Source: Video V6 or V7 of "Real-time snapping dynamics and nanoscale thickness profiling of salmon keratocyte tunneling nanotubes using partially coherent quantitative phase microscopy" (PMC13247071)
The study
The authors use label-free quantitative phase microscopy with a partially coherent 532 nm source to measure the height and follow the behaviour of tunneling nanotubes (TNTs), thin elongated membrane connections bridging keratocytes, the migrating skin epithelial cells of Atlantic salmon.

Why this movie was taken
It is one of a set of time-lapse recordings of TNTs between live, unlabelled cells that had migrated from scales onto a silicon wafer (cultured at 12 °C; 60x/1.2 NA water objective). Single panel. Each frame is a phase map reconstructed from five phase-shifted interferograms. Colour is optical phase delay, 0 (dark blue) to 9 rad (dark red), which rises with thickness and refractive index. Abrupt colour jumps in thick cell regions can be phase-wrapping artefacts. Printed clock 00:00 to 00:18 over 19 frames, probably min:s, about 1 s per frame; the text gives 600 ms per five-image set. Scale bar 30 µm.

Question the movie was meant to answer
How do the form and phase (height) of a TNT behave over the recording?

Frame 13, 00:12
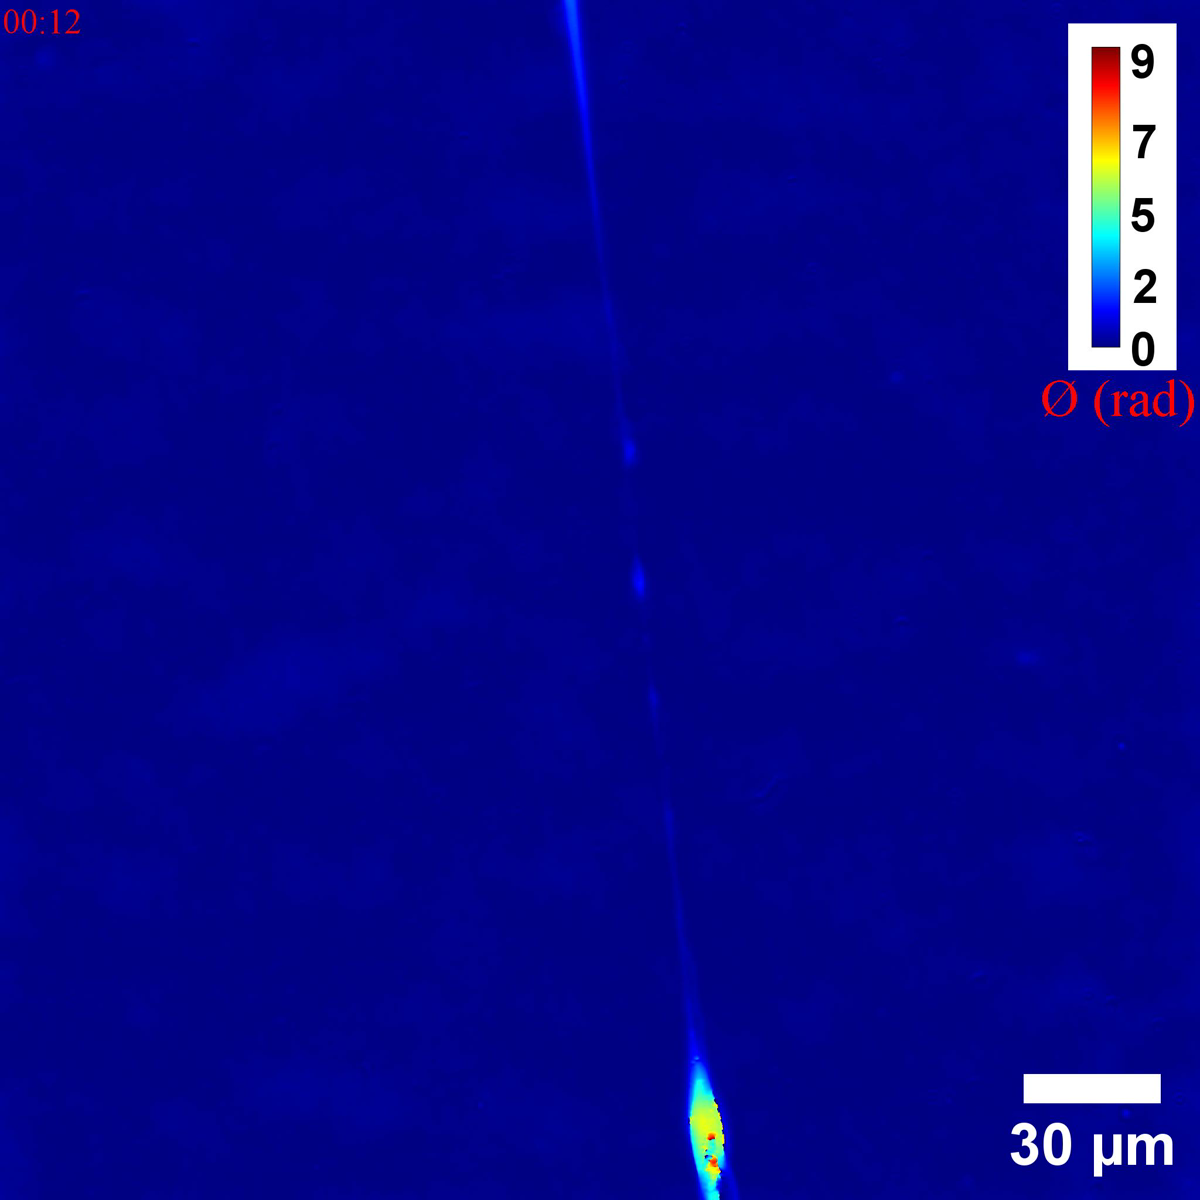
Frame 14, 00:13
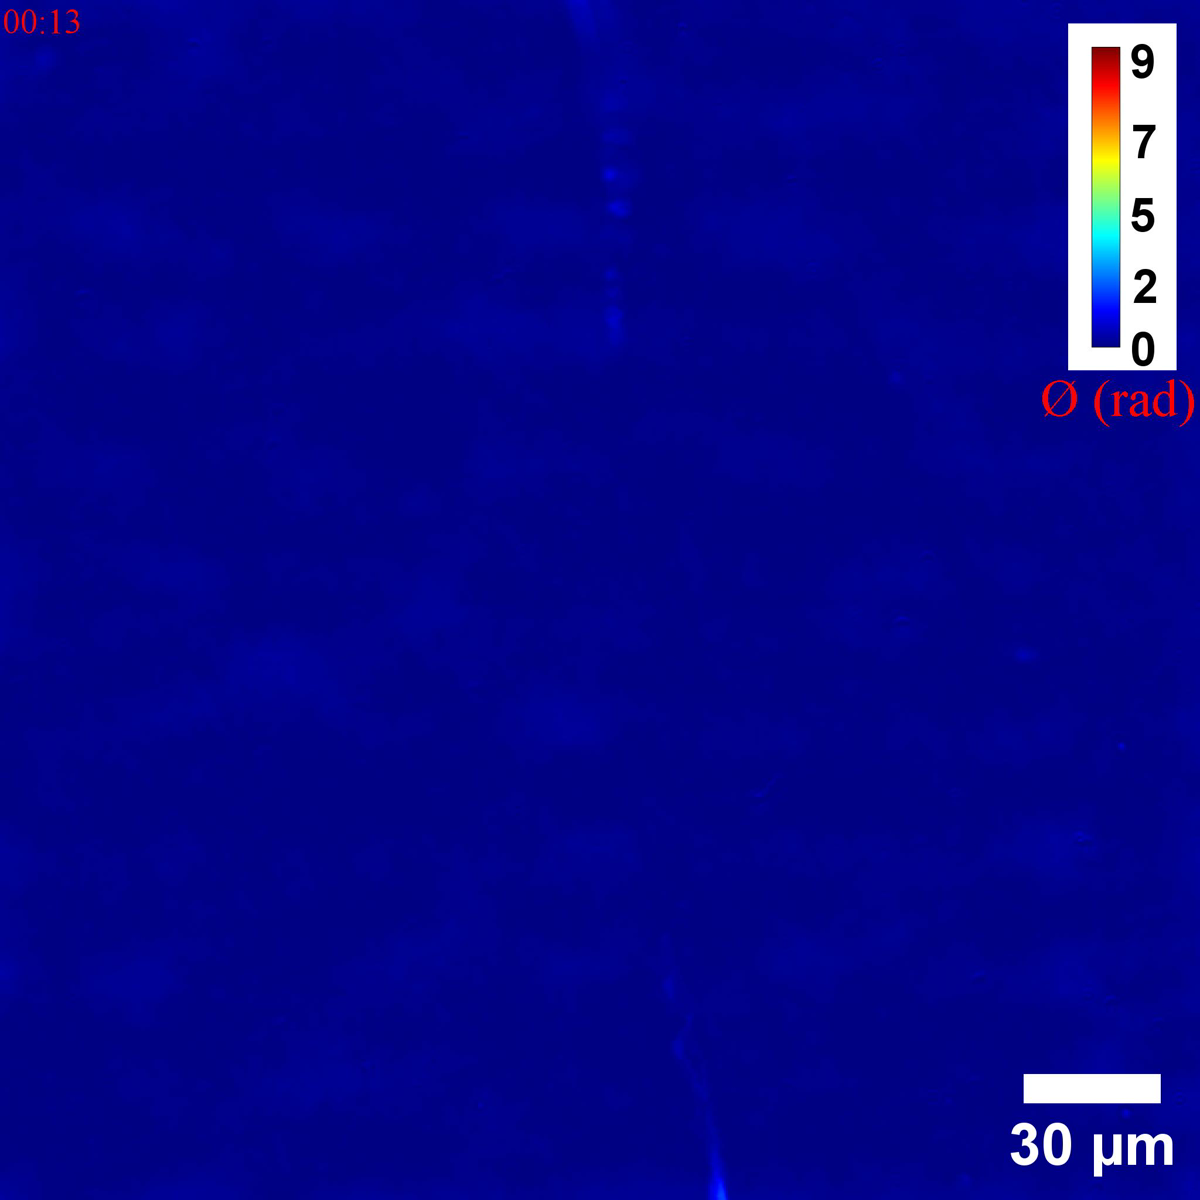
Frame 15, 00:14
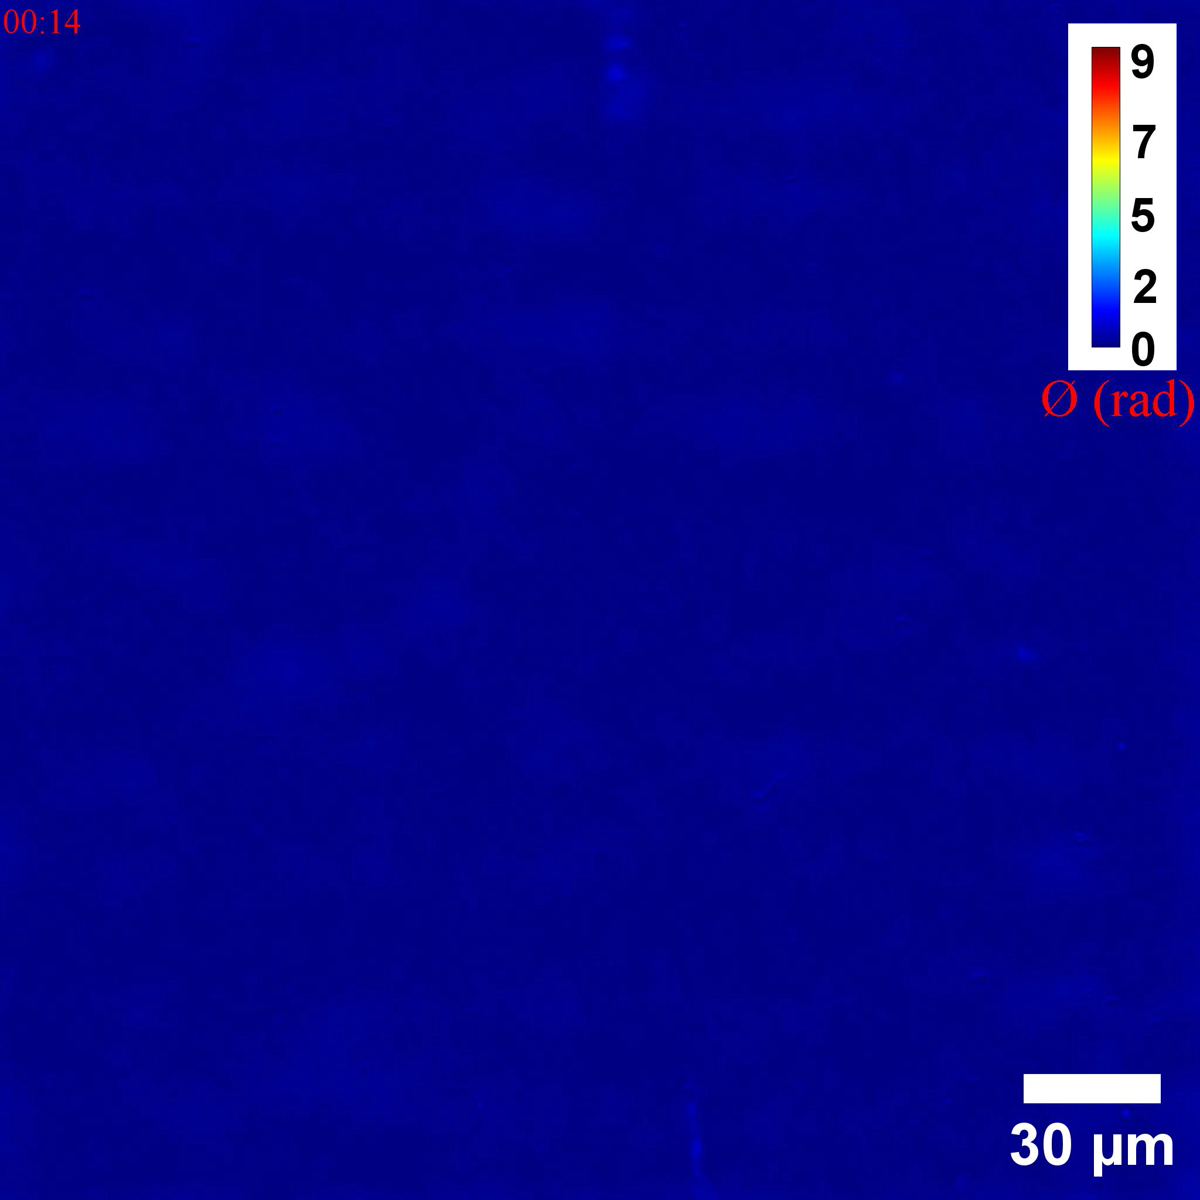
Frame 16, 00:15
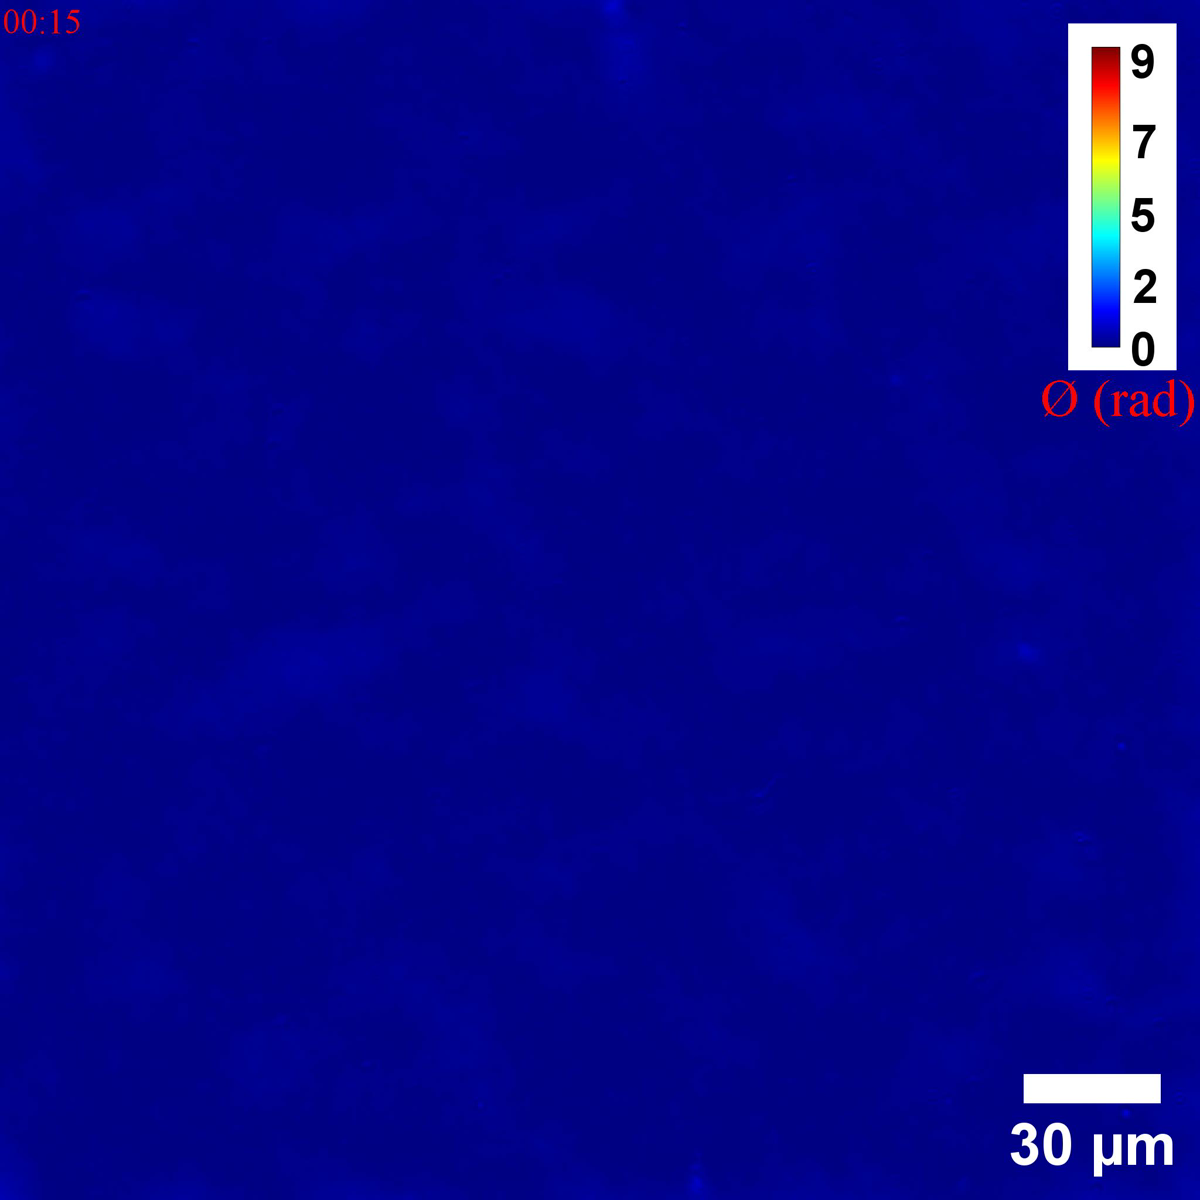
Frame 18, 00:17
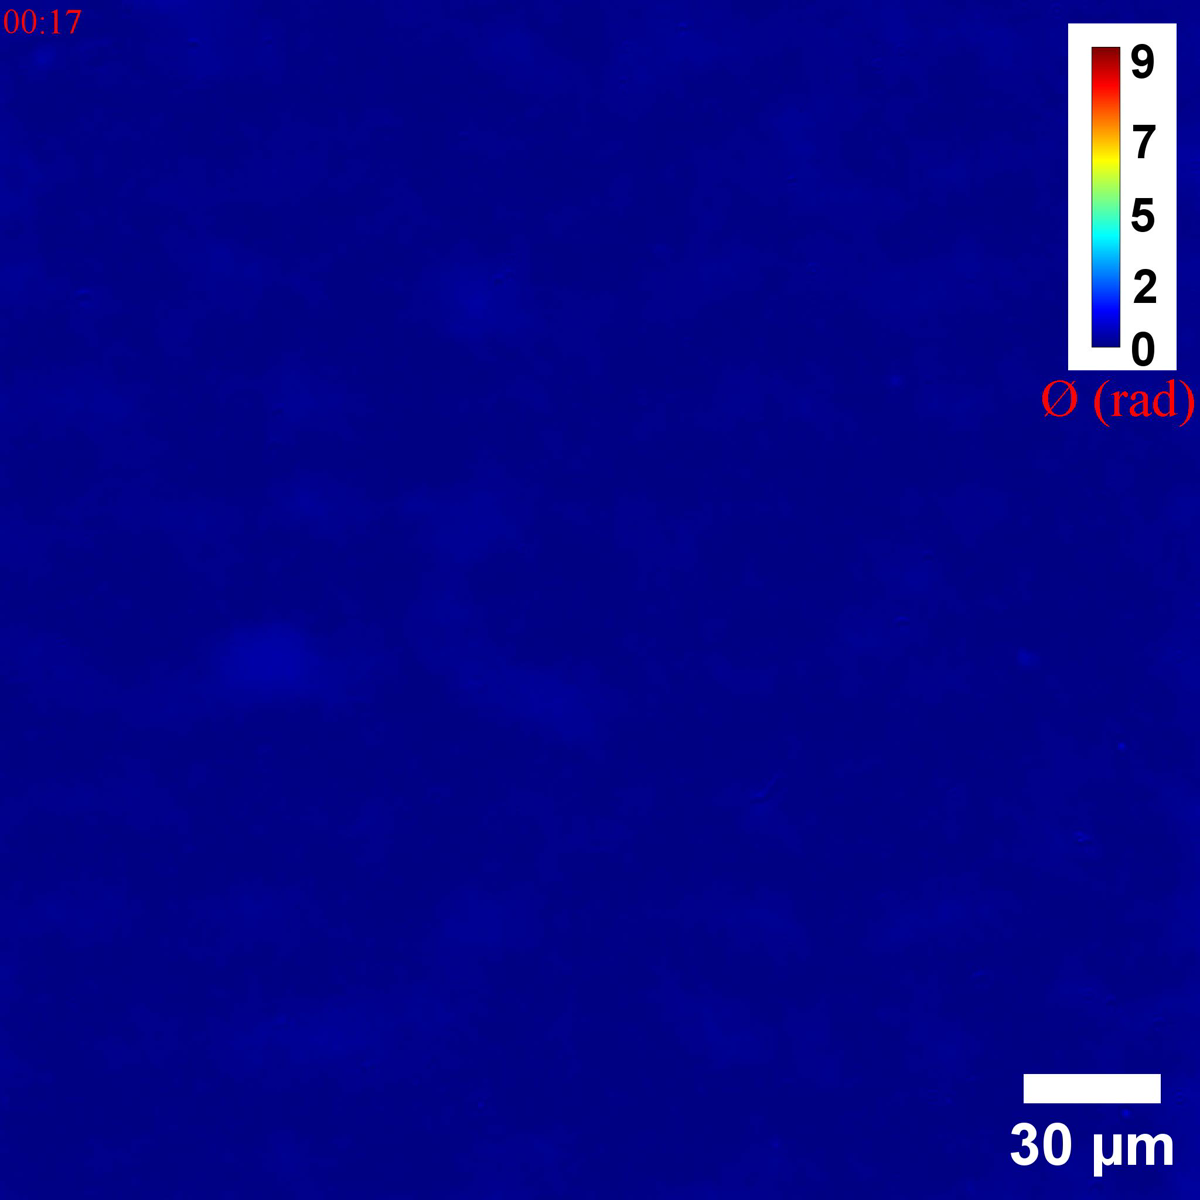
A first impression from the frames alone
A long tether between keratocytes ruptures and both ends recoil in opposite directions. The frames show an intact, straight tube up to frame 12, a doubled spindle in frame 13, and two remnants withdrawing in opposite directions from frame 14, with a gap of about 130 µm and later about 230 µm. Fixed background specks stay put. Opposed motion argues against stage drift or uniform flow. Inference: the tube was under tension and failed in about a second. The background does not mention breakage, so a live, label-free record of nanotube failure is worth a second look.

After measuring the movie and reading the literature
Stretched cell-to-cell thread snaps and springs back
A very thin thread joining two fish skin cells is slowly stretched, snaps within about a second, and its two halves spring apart, an event of the kind the source paper was written to report.

Two salmon skin cells are apparently joined by a thread visible mainly at its beads and spindle; the upper cell is never in view. For twelve frames the thread is intact but not at rest. Its three beads climb toward the upper end while the spindle at the bottom hardly moves, so it is being drawn out, by about 0.6 µm per frame, with the interval between the second and third beads stretching fastest in relative terms.

In frame 13 the spindle appears twice and every bead dims by 28-40 % without shifting. Each map combines five exposures over about 600 ms, so the simplest reading, an inference, is that the thread gave way late in that set. From frame 14 the remnants are 140, 217 and 239 µm apart, then leave the field. The background stays registered within half a pixel, which a stage jump would not allow. The observation and the inference of tension both hold for this one thread. What cannot be tested here is the trigger, the focus, and each exposure by itself.

The event repeats: 3 of 5 sister movies opened show a clear snap, one thread stays intact, and one is unresolved. Recoil is slower in all three, with about 59-70 µm in the first frame for MOESM6 and less in the other two.

It is not new. The source paper is titled for snapping dynamics, compares six broken with six unbroken nanotubes and plots height through the snap. The background given to the first reader left this out. Human HEK nanotubes are already known to be elastic and to break when cells separate quickly. I did not find a recoil speed or pre-break stretch in the parts of the paper I read; Fig. S1 could not be opened.

One technical caution remains, and it is narrower than I first wrote. In 2 of 4 snaps, this movie and MOESM6, the frame before the gap shows a doubled spindle and sudden dimming. MOESM6 frame 204 is apparently Fig. 5i, where the text reads the drop as thinning before rupture. There 6 of 7 segments dim and one rises, and the gap begins to show in the same frame, so mixed exposures may explain much of the drop but real local thinning is not excluded. MOESM5 and MOESM4 lose phase gradually instead, which speaks against an artefact everywhere. The authors already drop the final two frames from their table. Single-exposure interferograms would settle it.

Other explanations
(1) Stage jump or drift: about 0.01; background registered within 0.5 px, ends move oppositely. (2) Focus loss or an intact thread moved away: about 0.03; would not give two ends moving apart over frames 14-16; no focal stack to close it. (3) Detachment at a cell rather than along the thread: about 0.05; only one end would recoil. (4) Fluid disturbance as trigger: about 0.1, untested, and still a rupture. (5) Real pearling in frame 14 rather than multi-exposure repeats: about 0.2; display clips negative phase and one frame shows it.

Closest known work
Nearest: PMC13247071 (opened): same movies and same event; recoil speed and pre-break stretch not found there. Next: PMC9551289 (opened in passages): HEK293 TNTs are elastic, under tension, and break when elongated faster than about 0.5 µm/min; same mechanism. Differs: human line, fluorescence and AFM, far slower elongation than the roughly 35 µm/min here; no recoil speed in the passages read. Seen only in search, not opened: PMC11035862, PMC6627088, PMC9806176. Left as new: only the recoil and stretch numbers, and a caution about the last pre-snap frame.

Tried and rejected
Pre-break thinning here: inter-bead integrals too noisy (0.7-1.5, control -0.1 to 0.2) to show a trend. First automatic MOESM6 gap measure missed the tether; redone on a corrected line, which lowers my by-eye 77 µm to about 59-70 µm. A single mixed-exposure artefact for all pre-snap dimming: rejected, 2 of 4 only. Single-speck tracking too noisy, and one registration window was locked by printed overlay; neither used. Five literature searches found no nanotube recoil measurement; some were largely off topic.

